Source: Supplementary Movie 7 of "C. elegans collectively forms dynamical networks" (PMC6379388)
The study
The authors grow very large numbers of C. elegans on dog food agar, film worms that have climbed onto a surface, and test how external conditions and the worms' own motility affect their group behaviour.

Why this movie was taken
It is an optogenetic test with prolonged, mild blue light. The worms (strain ZX899, lite-1 mutant background, mec-4p::ChR2) carry the light-activated channel channelrhodopsin-2 in the six touch neurons; its cofactor all-trans-retinal was added to their food. Worms on the inner surface of a Petri plate lid at 23 °C are filmed in one greyscale view; pale shapes are worms, and the authors call crowded strands of worms bundles. No fluorescent marker is described for this view. Light of about 50 µW mm⁻² is given for about 30 s, marked by light blue shading. The yellow clock runs from 0.0 to 210.6 s; the fixed label '33.7 sec' is probably the illumination time. Playback is 6.7 times real speed. Scale bar 1 mm.

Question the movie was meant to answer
Does prolonged activation of these neurons change the worms' movement and the arrangement of the group, during and after the light?

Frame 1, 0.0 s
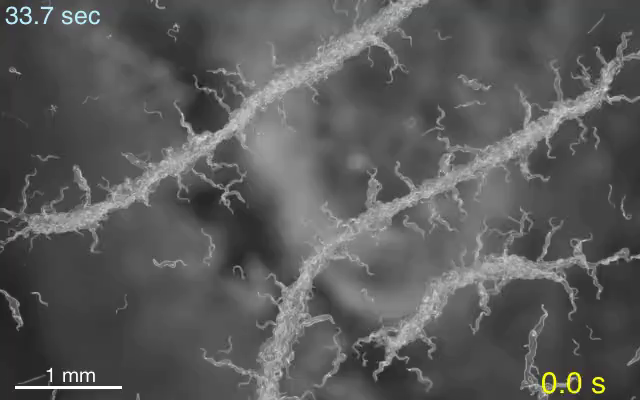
The worms have gathered into a branched network: three thick bundles hold most of them, while single worms and small groups protrude from the sides or lie alone on the lid. Against the 1 mm bar, most singles span only a few tenths of a millimetre, so they are probably larvae, perhaps dauers. Each worm crawls by passing dorsoventral bends along its body, and many isolated worms hold such sinuous postures. Bundles probably persist because worms that meet align and are held together by capillary attraction in their shared water film, while individuals continually join and leave. One frame cannot show that exchange, and the protruding worms could be doing either.

The experiment targets the six touch neurons (two ALM, two PLM, AVM and PVM). With retinal, channelrhodopsin-2 lets cations in under blue light and depolarizes them. In other work, the anterior cells drive reversal and the posterior cells drive forward acceleration through command interneurons; lighting all of them often favours reversal. The lite-1 mutation reduces the worms' own blue-light avoidance. The test is whether sustained, mild activation changes individual movement enough to loosen or reshape the bundles.

No illumination shading is present, so this is the baseline: compact bundles with fringed edges, separated by sparsely occupied surface.

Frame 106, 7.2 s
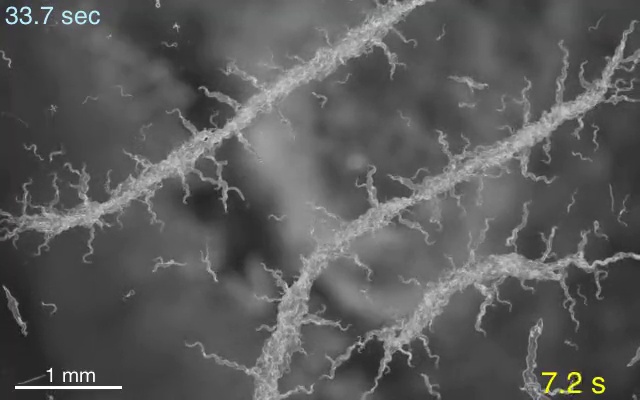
The worms are still in their unlit baseline, and the bundles are holding their course while individuals at their edges keep moving. The exchange that the first frame could not show is now visible. One worm crawls off the tip of a side branch on the upper face of the shortest bundle and ends up alone on the lid, and a larger side branch nearby comes away at its base by about 1.6 s. Worms also join: a chain from the near end of the shortest bundle meets a strand from the foot of the neighbouring bundle by about 3.6 s, bridging the two, and the bridge parts again by about 6 s.

So a stable bundle does not mean still worms, but the movement is uneven. Side branches bend and change shape within a second or two, whereas the worms packed in the bundle cores change their arrangement only about a third as much over 0.4 s, and the bundle axes barely shift. Probably neighbours and shared water film confine them, or many are simply quiet, and only those at the edge push free, with arrivals roughly offsetting losses. Isolated worms move at a median of about 0.02 mm/s. Without blue light, none of this can be attributed to channelrhodopsin-2; it is the background against which any light response must be judged.

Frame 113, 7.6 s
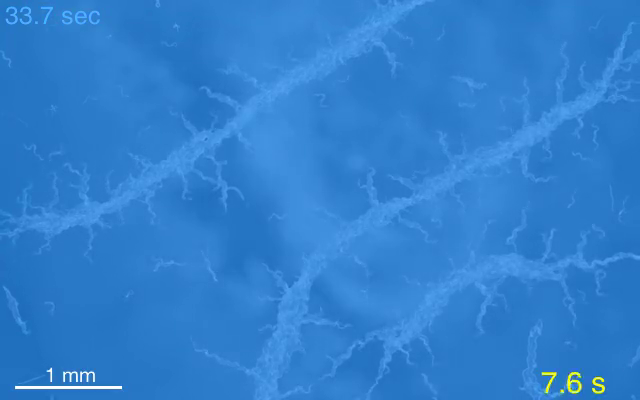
The touch neurons are now under blue light: the shading appears between 7.2 and 7.6 s, so the worms have had at most about 0.4 s of stimulation. Channelrhodopsin-2 opens within milliseconds in other work, so in worms that have taken up retinal, the six neurons are probably already depolarizing and driving the command interneurons. Muscles need longer to turn that drive into a visible reversal or change of speed, especially in mild light.

The group has not yet responded. All three bundles keep their course and width, and the larger side branches stay attached in nearly the same postures. A lone worm beside the longest bundle bends more tightly into a zigzag, but worms bent this quickly before the light too, so it cannot be counted as a response. The shading lowers contrast, so the thinnest protruding worms that fade here have not necessarily withdrawn. If 33.7 s is the illumination time, the light should last until about 41 s.

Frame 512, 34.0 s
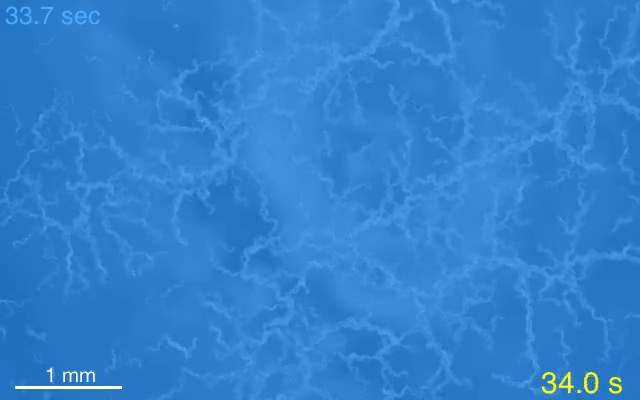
The illuminated worms have abandoned their thick bundles and spread into a loose mesh of thin, branching strands, far beyond the unlit edge turnover. The response begins within about 2 s: the worms' arrangement starts changing faster by about 9 s, and the longest bundle is already bending into kinks by 9.6 s. By 12 s the bundles zigzag, by 16 to 21 s they fray along their length, with worms pushing out from both sides, and by 25 s strands fill much of the formerly sparse surface. After that the mesh mostly rearranges, and by 34 s clearer thin strands enclose open gaps.

The densely packed cores, the quietest places before the light, now change fast as well, so the light apparently sets confined worms moving and not only those at the edge. Depolarized touch neurons probably drive this; in other work whole-body activation of these neurons raises reversals (PMC8827482). Crowded worms pushing against one another could buckle a bundle before it opens, though individual reversals cannot be resolved here. Capillary attraction probably still holds small groups together while movement overcomes the larger bundles. In the study's companion recording without retinal, stronger light pulses of up to 2 s left the bundles unchanged, which favours channelrhodopsin-2 over light sensing, although that light dose was smaller.

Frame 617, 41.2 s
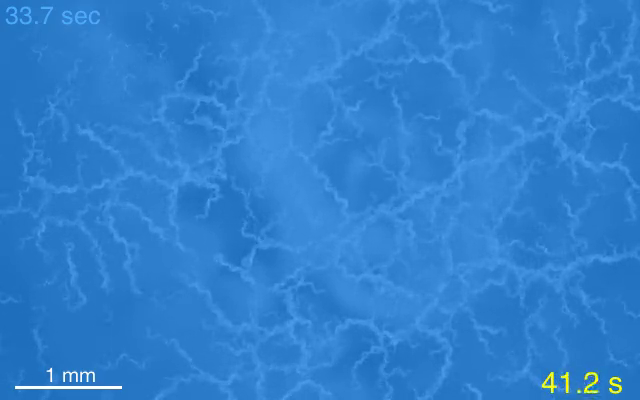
The illuminated worms have stopped spreading outward and are gathering into fewer, more continuous strands, although the light is still on. Their movement is also waning: the arrangement changed fastest at about 27 s, roughly 20 s into the light and at about 2.7 times the unlit rate, and has slowed by about a fifth by 41 s. In the left-hand cluster, a tangle of short branches gives way to one long, wavy strand with side branches hanging from it. Near the centre, loosely scattered worms line up into a compact chain between about 37 and 41 s, while the long diagonal strand becomes straighter and more distinct. Strands also part and reconnect, so this is gradual remodelling, not a freeze, and the thick original bundles have not returned.

Worms that meet probably align and are drawn together by their water film, which becomes easier as their light-driven activity wanes. Channelrhodopsin-2 current partly declines under sustained light, and touch responses habituate in other work; either could explain the slowing. If the 33.7 s label is right, the light is about to end, so neither the slowing nor the regrouping can be credited to its removal.

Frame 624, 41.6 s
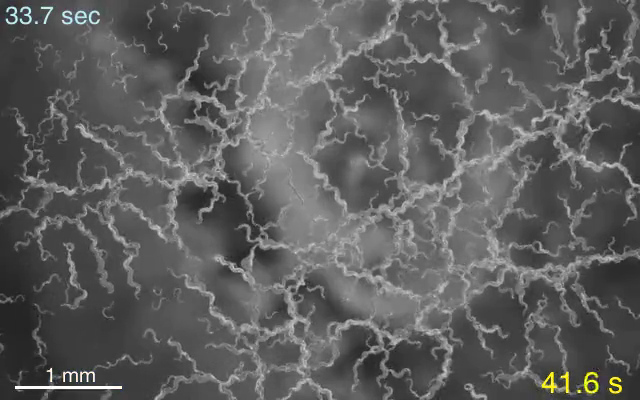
The touch neurons have just lost their drive: the shading disappears between 41.2 and 41.6 s, so illumination lasted about 34 s and the 33.7 s label is indeed its duration. Channelrhodopsin-2 closes within tens of milliseconds in other work, so the neurons are probably already repolarizing, while the command interneurons and body-wall muscles need longer to show it as changed crawling.

The group has not yet reacted. The main strands keep their courses and junctions, so this branched mesh is the starting point for recovery and the thick bundles are still dispersed.

With contrast restored, many thin side branches and lone, sinuous worms appear in the gaps; they were mostly masked by the shading, not newly arrived. Isolated worms are about as numerous now as before the light, so most of the worms that left the bundles went into thin strands and did not scatter singly. A few worms curl into tight loops at one end, possibly while turning, but one frame cannot link this to light offset.

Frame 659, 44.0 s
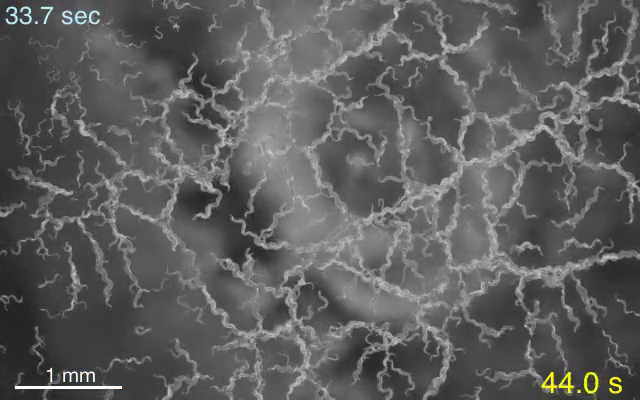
The touch neurons have had about 2.4 s without light, yet the worms neither freeze nor return to thick bundles; they keep crawling and swapping contacts within the thin-strand mesh. Their arrangement is still changing about twice as fast as before the light. Near the centre, the free upper end of one strand joins a neighbouring branch by about 42.8 s, making a continuous chain. Just to its left, the strand that linked the left-hand cluster to the worms below has parted by about 42.4 s, and its worms form a shorter strand hanging in the gap. The left cluster's long wavy strand also breaks up partway along, while the long diagonal strand becomes more compact.

Light offset has no distinct effect yet: the slow decline in movement that began under the light simply continues. Channelrhodopsin-2 has probably closed, so the worms' persisting activity points to an aroused state outlasting the stimulus. In other work, mechanical stimulation raises locomotion for 1 to 2 min through FLP-20 peptides from mechanosensory neurons (PMC6162336), and a similar release is a possible cause here. Rebuilding bundles must also wait for worms to meet, align and be drawn together by their water film.

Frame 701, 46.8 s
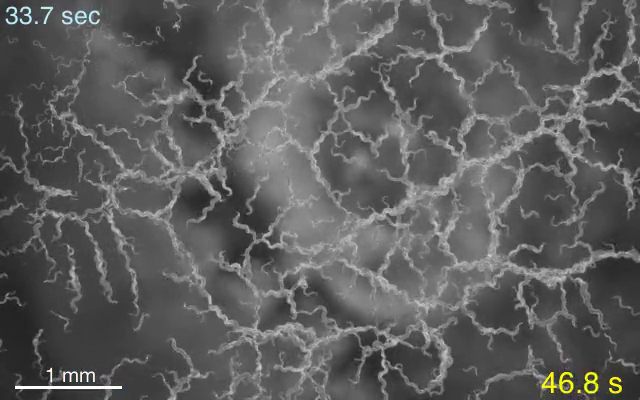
About 5 s after the light ended, the worms are still remodelling their mesh, with a modest shift toward longer, more continuous strands, while moving nearly twice as actively as before the light. Near the centre, worms from the group below reach up and join the left end of a neighbouring strand that runs toward the diagonal, making a branched junction by about 46.4 s. The short strand left hanging in the gap just above stays isolated, with both ends free. Along the long diagonal strand, a small side loop is drawn in and the strand straightens. In the left-hand cluster, separate pieces line up into more continuous wavy strands, while a vertical link lower in the field parts.

Each undulating worm at a free end probably probes the surrounding surface, and a chance contact lets the water film pull bodies side by side. Once aligned, neighbours may zip together, shortening loops. Because similar consolidation began before the light ended, it cannot yet be assigned to loss of touch-neuron drive, and the thick bundles remain absent.

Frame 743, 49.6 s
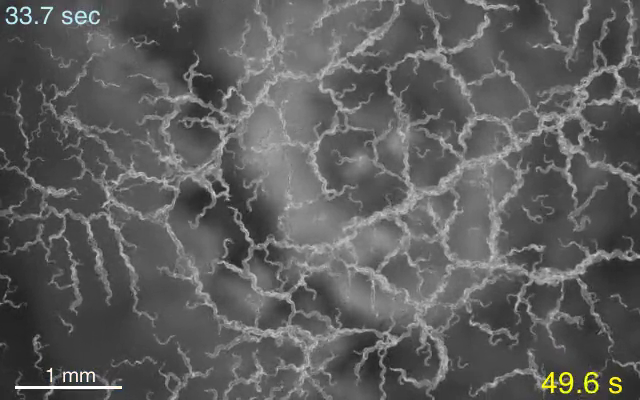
The worms continue to remodel the mesh about 8 s after light-off, losing some links while making others, with still no return to thick bundles. Near the centre, the chain forming the left side of the open ring loses its lower contact with the long diagonal strand by about 47.6 s. Its free end then draws up and curls into a hook by 49.6 s. Farther left, worms in the free arm of the recently formed branched junction straighten upward into a longer chain that almost reaches the left cluster's lowest branch, passing the isolated short strand, whose worms loosen into a ragged group.

Once a link parts, surface tension in the shared film may pull the released worms back against their neighbours as they keep undulating, so a lost bridge can thicken what remains. The left cluster's hanging branches barely change, so turnover is uneven. Overall the worms are joining up, with fewer separate strands than a few seconds ago, but this continues the trend begun under the light and is not a distinct light-off response.

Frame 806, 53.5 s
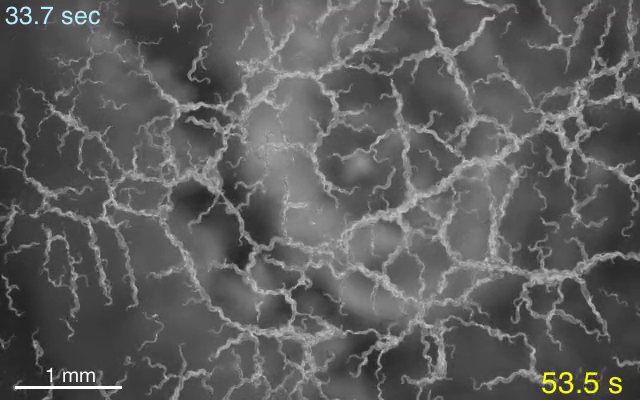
The worms are now rebuilding longer connections about 12 s after light-off, and one link shows how. Just left of centre, worms in the free arm of the branched junction meet the left cluster's lowest branch between about 50.8 and 52.3 s. The joined strand then straightens within about a second, into a nearly direct line by 53.5 s. Contact probably lets the water film align worms from both sides, and capillary tension, perhaps with their own crawling, takes up the slack.

Losses continue too. A small branched group above the left cluster comes free by about 51.6 s, and by 53.5 s one of that cluster's hanging branches has parted from its strand and arches over alone. The chain beside the open ring has not regained its lower contact.

Several strands now look smoother and more continuous, and the worms are calming: their arrangement changes about 1.5 times as fast as before the light, down from twice as fast at 44 s. Slower worms should hold contacts longer, so calming and film-driven coarsening probably act together. Thick bundles are still absent, so recovery is far slower than channelrhodopsin-2 closing.

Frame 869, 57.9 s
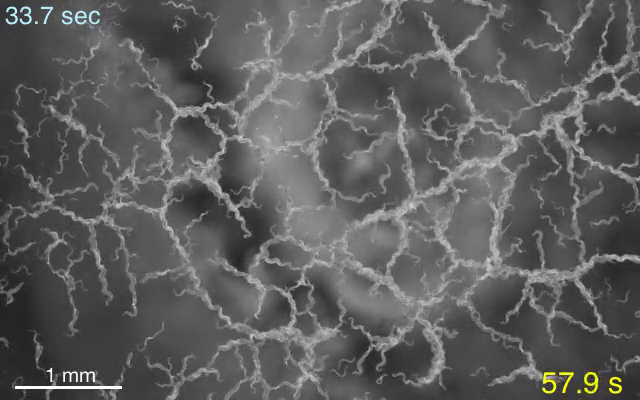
The worms' newest bridge has already failed. Left of centre, worms at the lower end of the straightened strand lose contact with the group below between about 54.3 and 55.1 s, roughly 3 s after joining. The freed strand first bends irregularly, then draws up and compacts into a thicker, straighter strand hanging from the left cluster. Retraction after release fits a strand that was under tension, probably from the shared water film, though worms crawling back among their neighbours could also shorten it.

Elsewhere, worms above this gap line up into a continuous link between the left cluster and the open ring's chain by about 57 s. On the ring's right side, the vertical strand sheds its rightward branch and straightens.

About 16 s after light-off, then, worms are trading links for compact strands, and the network's total strand length has begun to shrink, from about 61 mm at 44 to 47 s to about 58 mm. Individuals are calming at the same time: the arrangement now changes only about a third faster than before the light, consistent with arousal that fades over tens of seconds.

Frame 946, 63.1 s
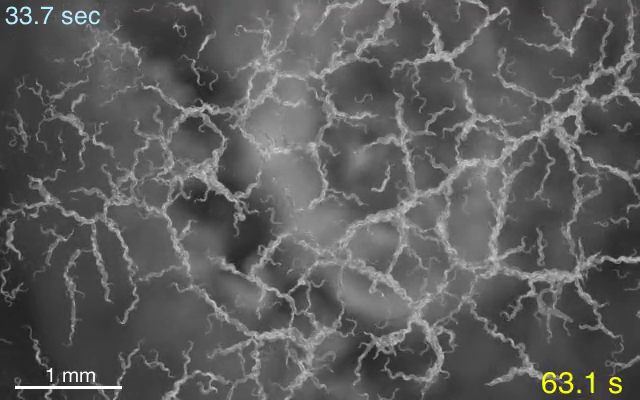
The worms are still exchanging neighbours about 21 s after light-off, and compaction now looks less like an end point than I implied. The strand that drew up from the failed bridge shortens by roughly a third or more over these 5 s, but its tip first curls and then frays into separate worms. Gradual shortening with a splaying tip suggests that the worms' own crawling contributes, since film tension alone should have kept the tip gathered.

On the open ring, worms at the end of the hook break away by about 59.5 s into a small isolated group, leaving the ring's lower side open. Nearby, a loose chain attaches to the vertical strand as a side branch by about 60 s. Near the top, the link between two branched strands parts by 63 s, leaving lone sinuous worms beside the gap.

Water film gathers worms while undulation probably peels them off. Both continue without touch-neuron stimulation, and no thick bundles have reformed.

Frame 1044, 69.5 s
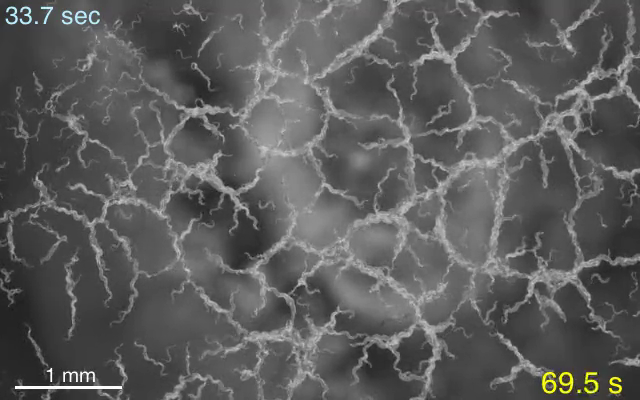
The worms are making several new connections about 28 s after light-off, mainly because free ends reach neighbouring strands, but the number of separate strands across the field hardly changes, so losses roughly match them. By 69.5 s, the vertical strand right of centre gains bridges on both sides, one toward the rounded loop near the top and one toward the branched strand to its right. Below it, a small isolated group lengthens downward and joins the long diagonal strand at the end of the interval. These lengthening free ends suggest that the worms crawl into contact before their shared film holds them together.

Worms around the rounded loop settle into a smoother, nearly circular path, which fits film tension taking up slack. Losses continue: one of the left cluster's hanging strands separates by about 65 s and remains alone.

The worms' movement has now fallen back to its unlit level: the arrangement changes no faster than before the light, and isolated worms again move at about 0.02 mm/s. Light-driven arousal has therefore outlasted the light by roughly 25 to 30 s. Yet no thick bundles have reformed, so the altered arrangement outlasts the altered movement.

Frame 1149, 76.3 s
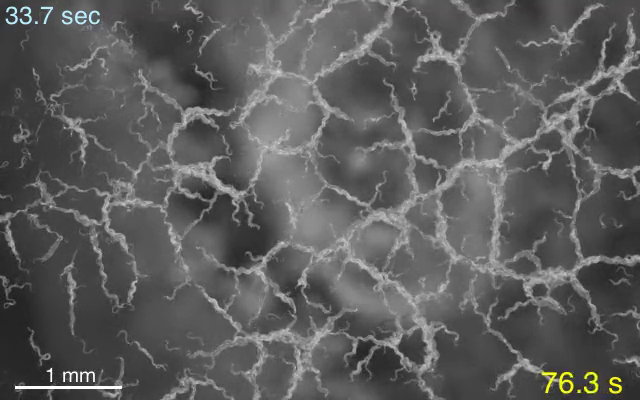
The worms' reconnection is proving provisional about 35 s after light-off: some free ends bridge gaps, while links as young as several seconds fail. Right of the field's centre, a chain hanging below the diagonal network reaches the separate strand beneath it by about 73 to 74 s, and the joined path then persists to the end of the interval. On the open ring, the worms of the lower hook regain contact with the long diagonal strand and hold it. In contrast, the recent bridge from the vertical strand toward the rounded loop has parted by 76.3 s, although the bridge on its other side nearly or just holds. A thin link across a neighbouring opening also separates after about 73 s, and a hanging strand in the left cluster loses its side connection.

Slender bridges probably contain few worms, so one individual crawling away can break them, whereas thicker strands have enough aligned neighbours and shared film to survive such departures. The major strands keep their courses and the network continues to draw in, with total strand length down to about 52 mm and strands slightly broader on average. The worms are now a little less mobile than before the light, but no thick bundles have reformed.

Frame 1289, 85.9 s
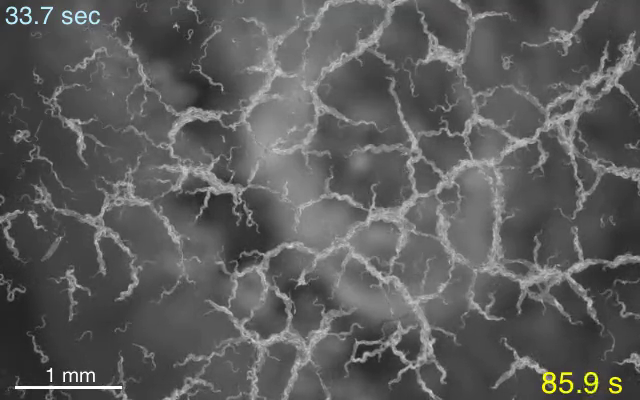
About 44 s after light-off, the worms are still rewiring the mesh, and several bridges have failed. Below the open ring, one strand swaps partners: it loses its thin link to the ring by about 81 s and arches left into a small, formerly isolated group. Worms from the left cluster then extend toward that group, nearly or just touching it by 85.9 s. Nearby, a strand hanging from the diagonal network reaches the branched group below by about 81 s but parts from it by about 83 to 84 s.

The left cluster's long link to the lower network also breaks, as does the vertical strand at the far right. The chain below the diagonal network lets go of the strand beneath it by about 81 s and swings to a neighbouring side branch, closing a loop that opens again by 85.9 s.

Free ends probably reattach wherever crawling worms meet wet neighbours, while departing worms break slender bridges. The thicker diagonal strand survives, consistent with many aligned bodies sharing film. Such turnover resembles the edge exchange before the light, and individual worms now move slightly less than they did then, so the arrangement stays altered although heightened movement has ended.

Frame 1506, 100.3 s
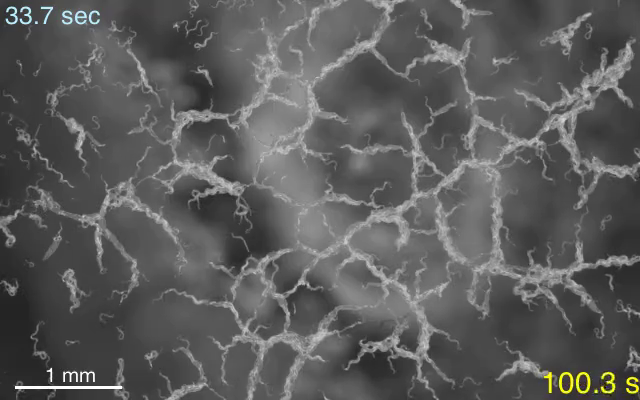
The worms are still swapping partners about 59 s after light-off, and they are doing it near existing strands. The strand below the open ring completes its thin bridge to the left cluster by about 90 s, but by about 93 s its other end loses its firm contact with the diagonal network. Film tension in the newly joined strand could have pulled the older link apart, or worms there may simply have crawled away. Single-file worms then span the gap below it, making slender links by 100 s.

Just beneath the diagonal strand, a stubby branch lengthens, meets its neighbour by about 93 s and stays joined. Farther up, the vertical strand parts near its top, and by 100 s the worms left above reach the branched strand to the right.

Long links of few worms are lost while the well-populated diagonal strand persists, so bundle survival probably depends on the number of aligned neighbours. The worms have also grown quieter than in their unlit baseline: isolated ones move at about 0.012 mm/s, against 0.02 mm/s before the light. Meanwhile the network keeps drawing in, to about 46 mm of strand. Quieter worms should let film cohesion win, but no original thick bundle has returned.

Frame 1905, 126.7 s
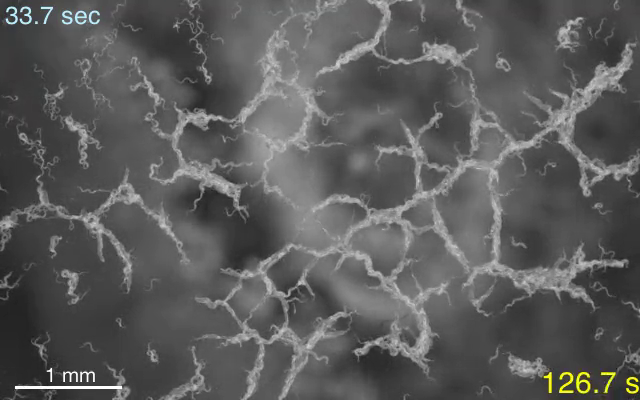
The worms now show a clearer shift toward bundle rebuilding, about 85 s after light-off, as side branches fold into the most populated strands. At the lower right, worms in short branches merge into a broad trunk between about 109 and 122 s, and the upper-right end of the diagonal network gathers its loose, open strands into a thicker bundle by about 118 s. Between them, the bowed strand straightens by about 122 s, and two isolated branched groups draw into compact clumps.

Contacts probably zip neighbouring bodies together, reducing the exposed film surface and pulling slack strands taut. Low locomotor activity should make those contacts harder to break: isolated worms now move at about 0.01 mm/s, roughly half their speed before the light. This could be fatigue or quiescence after arousal, or drying; the movie does not say which.

The thin links fare worse: the left cluster separates from the centre, and the slender chains left of the diagonal strand mostly vanish. Beneath the link-by-link turnover there is thus a steady trend, with total strand length down by about a third since 47 s and strands broader on average. Even so, thickening is local, and the original three-bundle arrangement has not returned.

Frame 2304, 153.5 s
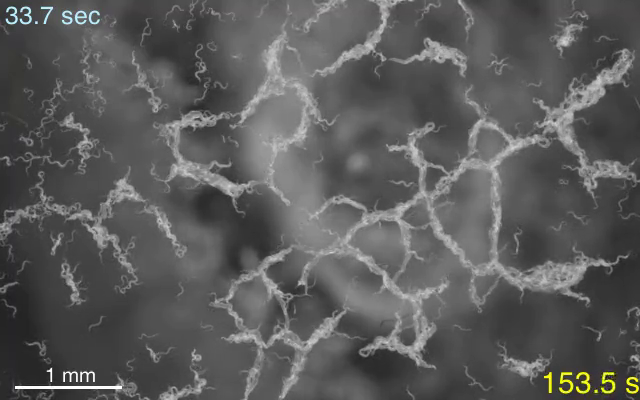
The worms now behave differently by region about 112 s after light-off: populated strands tighten while sparse ones unravel. At the lower right, worms in the broad trunk gradually draw into a spindle-shaped bundle with fewer side branches. In the upper-left cluster, a hanging side branch is taken into its thick strand by about 149 s, and near the top a small open loop closes into a single strand. On the diagonal network, two neighbouring junctions slide together into one, consistent with film-driven zipping. Over the whole field the network still draws in, to about 38 mm of strand.

In the lower-left cluster, by contrast, smooth strands become ragged from about 136 s as worms along them bend into curls, and more sinuous singles occupy the surrounding surface. A chain also detaches from the upper-left cluster by about 145 s. The arrangement there begins to change faster again while it stays slow elsewhere.

Isolated worms on the left are no faster than those elsewhere, both near 0.01 mm/s, so renewed crawling does not explain the unravelling. Fewer neighbours, or perhaps less shared water locally, more likely let undulation loosen these strands.

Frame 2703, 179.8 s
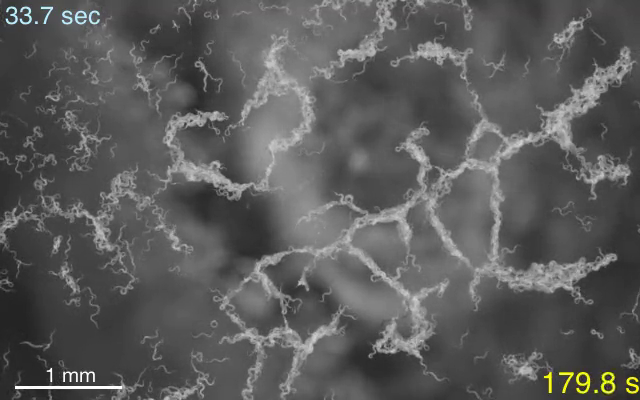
The worms' loosening is no longer confined to the sparse left side. By about 138 s after light-off, individuals along the populated strands are also curling into tight bends and loops. The upper-right bundle and lower-right trunk, whose worms lay largely aligned, become knobbly and curl-fringed, mostly after about 166 s. The lower-left cluster dissolves further into scattered, coiled singles.

The main network still holds its course. At the left end of the diagonal strand, worms thicken a tenuous junction into a smooth link by about 171 s, and a thin chain from the top reaches the rounded loop by about 175 s. Elsewhere, slender hanging links part or shrink.

My contrast between tightening crowded strands and unravelling sparse ones therefore needs softening: crowding seems to delay loosening rather than prevent it. A thinning water film could weaken side-by-side adhesion and let worms stick to themselves; altered locomotor drive is another possibility. The lateness and leftward start argue against a direct effect of light-off.

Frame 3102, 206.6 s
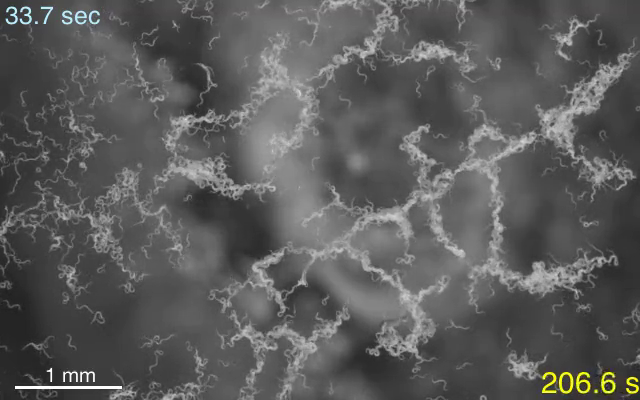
The worms' loosening has reached the best-populated part of the network about 165 s after light-off, and the strands roughen without abandoning their courses. Along the diagonal strand and the lower-right trunk, once-aligned worms increasingly bend into curls and project sideways. Links made of few worms give way: the chain from the top to the rounded loop parts by about 194 s, the upper-left cluster's lower link to the neighbouring ring by about 196 s, and two links in the lower network also separate. The earlier drawing-in has reversed, with more separate strands and more singles than 30 s ago.

Isolated worms still move at only about 0.009 mm/s, under half their speed before the light, so this is not the vigorous breakout seen under illumination. Curled neighbours share less side-by-side contact, so capillary attraction probably holds them less firmly. A thinning film could cause this, but so could altered bending of the worms themselves. Contact formation has not stopped: worms in the upper-left cluster's upper arm spread toward the ring, join it by about 193 s and stay connected.

My suggestion that crowding delays loosening is supported. The original thick bundles have not returned, although a late drying effect cannot be separated from a lasting effect of the light.

